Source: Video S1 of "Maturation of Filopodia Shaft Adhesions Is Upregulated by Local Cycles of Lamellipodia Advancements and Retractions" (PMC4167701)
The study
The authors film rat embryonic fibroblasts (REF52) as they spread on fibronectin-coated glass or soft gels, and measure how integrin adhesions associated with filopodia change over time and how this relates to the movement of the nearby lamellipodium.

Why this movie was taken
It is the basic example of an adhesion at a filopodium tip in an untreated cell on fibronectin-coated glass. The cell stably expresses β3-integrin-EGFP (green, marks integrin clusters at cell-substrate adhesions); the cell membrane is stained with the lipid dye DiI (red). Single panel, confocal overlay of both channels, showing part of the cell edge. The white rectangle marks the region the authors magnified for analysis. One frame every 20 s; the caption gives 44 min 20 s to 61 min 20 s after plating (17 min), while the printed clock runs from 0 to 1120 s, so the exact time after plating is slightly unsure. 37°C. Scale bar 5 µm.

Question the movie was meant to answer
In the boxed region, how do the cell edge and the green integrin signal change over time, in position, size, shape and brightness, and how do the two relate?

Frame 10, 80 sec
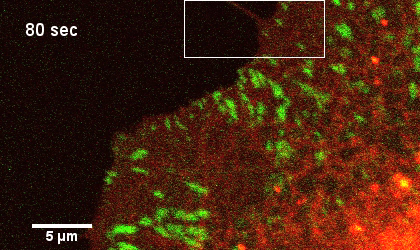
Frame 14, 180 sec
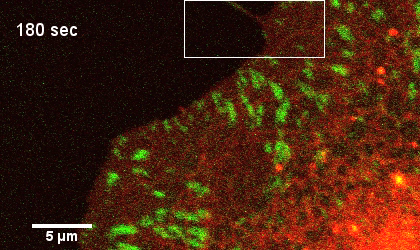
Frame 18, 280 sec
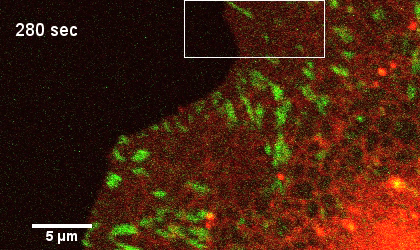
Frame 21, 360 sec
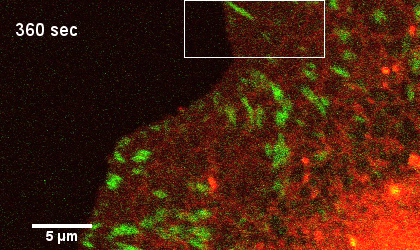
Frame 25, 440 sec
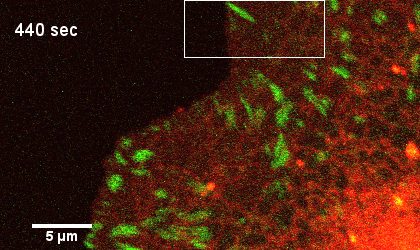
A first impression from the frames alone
Β3-integrin on the shaft appears while the neighbouring edge is still retreating, then assembly proceeds toward the filopodium base as the lamellipodium encloses it. Seen: clear integrin signal on the outer visible shaft from 120 s, with the concave edge still drawing back until about 180 s. The edge then advances 2-3 µm by 280 s, and the streak fills in toward the base, which is the brighter part by 260 s. It keeps brightening after the edge slows. Known: shaft clusters can become focal adhesions once covered by lamellipodium. Inference: the adhesion may be primed on the shaft and completed inward by retrograde flow of the arriving sheet. The direction of assembly is less expected than the precedence. The tip lay outside the field, so a tip origin is not shown.

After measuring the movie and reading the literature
Filopodium's grip starts outside, then grows inward
On one thin finger of a spreading cell, integrin gathered first on the outer part and then filled in toward the base as the cell edge swept over it, which is what the authors already describe and plot for this same finger.

What could not be tested comes first. This movie has no actin channel, no perturbation, no tip in view and one filopodium, and the call budget is spent. So the proposed cause, priming on the shaft followed by completion through retrograde flow of the arriving sheet, stays inference.

What is seen, in 1 of 1 filopodium: green on the outer shaft is weak until 80 s and clearly above dark glass from 120 s, while the inner shaft stays low until 200 s and rises sharply at 240-280 s. The inner end of the streak moves from about 1.5 to 2.3 µm as the cell edge passes. Cell area in the box does not grow before 180-200 s. Below the filopodium the edge draws back until about 180 s, then advances 2.5 µm by 280 s.

What speaks against the reading: on the upper flank the edge was already creeping forward from 20 s, so 'the neighbouring edge is still retreating' holds on one side only. Red drops 30% between 60 and 80 s, and outer-shaft red rises about 1.2-1.6 fold relative to the cell interior. One of three control spots brightens from 80 to 120 s, though all are roughly flat against 60 s. Part of the green rise may therefore be the shaft settling into focus. The rise is several fold and the inner shaft lags by about 100 s, so the order survives but its size is uncertain. The proximal-bright phase is brief and not seen in every frame.

Other movies: inward filling is clear in 1 and partial in 1 of 4 measured filopodia in 3 movies. The S2 base adhesion grows the other way, about 2.8 µm toward the tip, as the paper says. S7 is the same recording. Inward growth is thus not a general rule.

The paper states the finding: 'rapidly elongated rearward towards the cell edge', then overrun by the lamellipodium, and Fig. 1 plots this very filopodium with onset at 120 s and a jump in length by 220 s. It places the start near the tip and plots brightening on contact. The residue is timing: the authors have the lamellipodium advance immediately after the cluster, I find net gain 60-80 s later, in one event with the two flanks disagreeing. The result is real, already published, and of low interest as new.

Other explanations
1) Focus, laser or display change at 60-80 s as the whole cause (about 7%): for, the red step, one control spot rising, outer-shaft red rising about 1.2-1.6 fold relative to the cell; against, outer green rises several fold, p99 and green mean do not rise, and inner shaft lags by about 100 s. A partial contribution is likely enough to matter for the size of the rise, not its order.
2) More membrane at the outer shaft as the whole cause (about 5%): for, the same relative red rise; against, it is too small for the green rise.
3) What drives inward extension: tension or flow along the filopodium itself about 35%, sheet-coupled assembly about 45%, undecided 20%. For the first, signal lay 1.3-1.6 µm inward before the edge came; for the second, the main extension came as the edge arrived. Not separable at this frame spacing.
4) Growth follows the lamellipodium from wherever integrin starts: for, S2 grew distally (distal end x 69 to 49, about 2.8 µm; proximal 77 to 82, about 0.7 µm; Fig. S1). Inward direction is then a property of tip starts, not a rule.

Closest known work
Nearest: PMC4167701 (source, opened). Same filopodium, distal start, rearward elongation, overrun and widening. Left as new: at most a 60-80 s delay between cluster and net edge advance, in one event, and a brief proximal-bright phase. PMC2910478 (opened, keyword passages): B16F1 filopodia, adhesion markers on stationary filopodia, zyxin on their proximal part; no integrin assembly kinetics in those passages. Quoted by the source, not opened: ref 21 (fish fibroblasts, paxillin in filopodia adhesions coinciding with lamellipodium advance up to and past them) and ref 22 (keratinocytes, filopodia adhesions enlarging along the filopodium axis when the lamellipodium reaches them). Abstract openings only: PMC6345628, PMC8456781, PMC6689027, PMC5651867.

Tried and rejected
Green/red ratio as the main test, because red steps at 60-80 s; absolute green against dark glass used instead. My earlier statements that no control adhesion rose and that flat shaft red excludes membrane or focus were too strong and are withdrawn. Fixed-axis kymograph checked with per-frame axis fits. Threshold streak fits fail on faint or broken streaks. S7 as a repeat: frames match S1 at correlation 1.0 and Fig. 5 says same sequence. S3 and S6 could not test the claim.

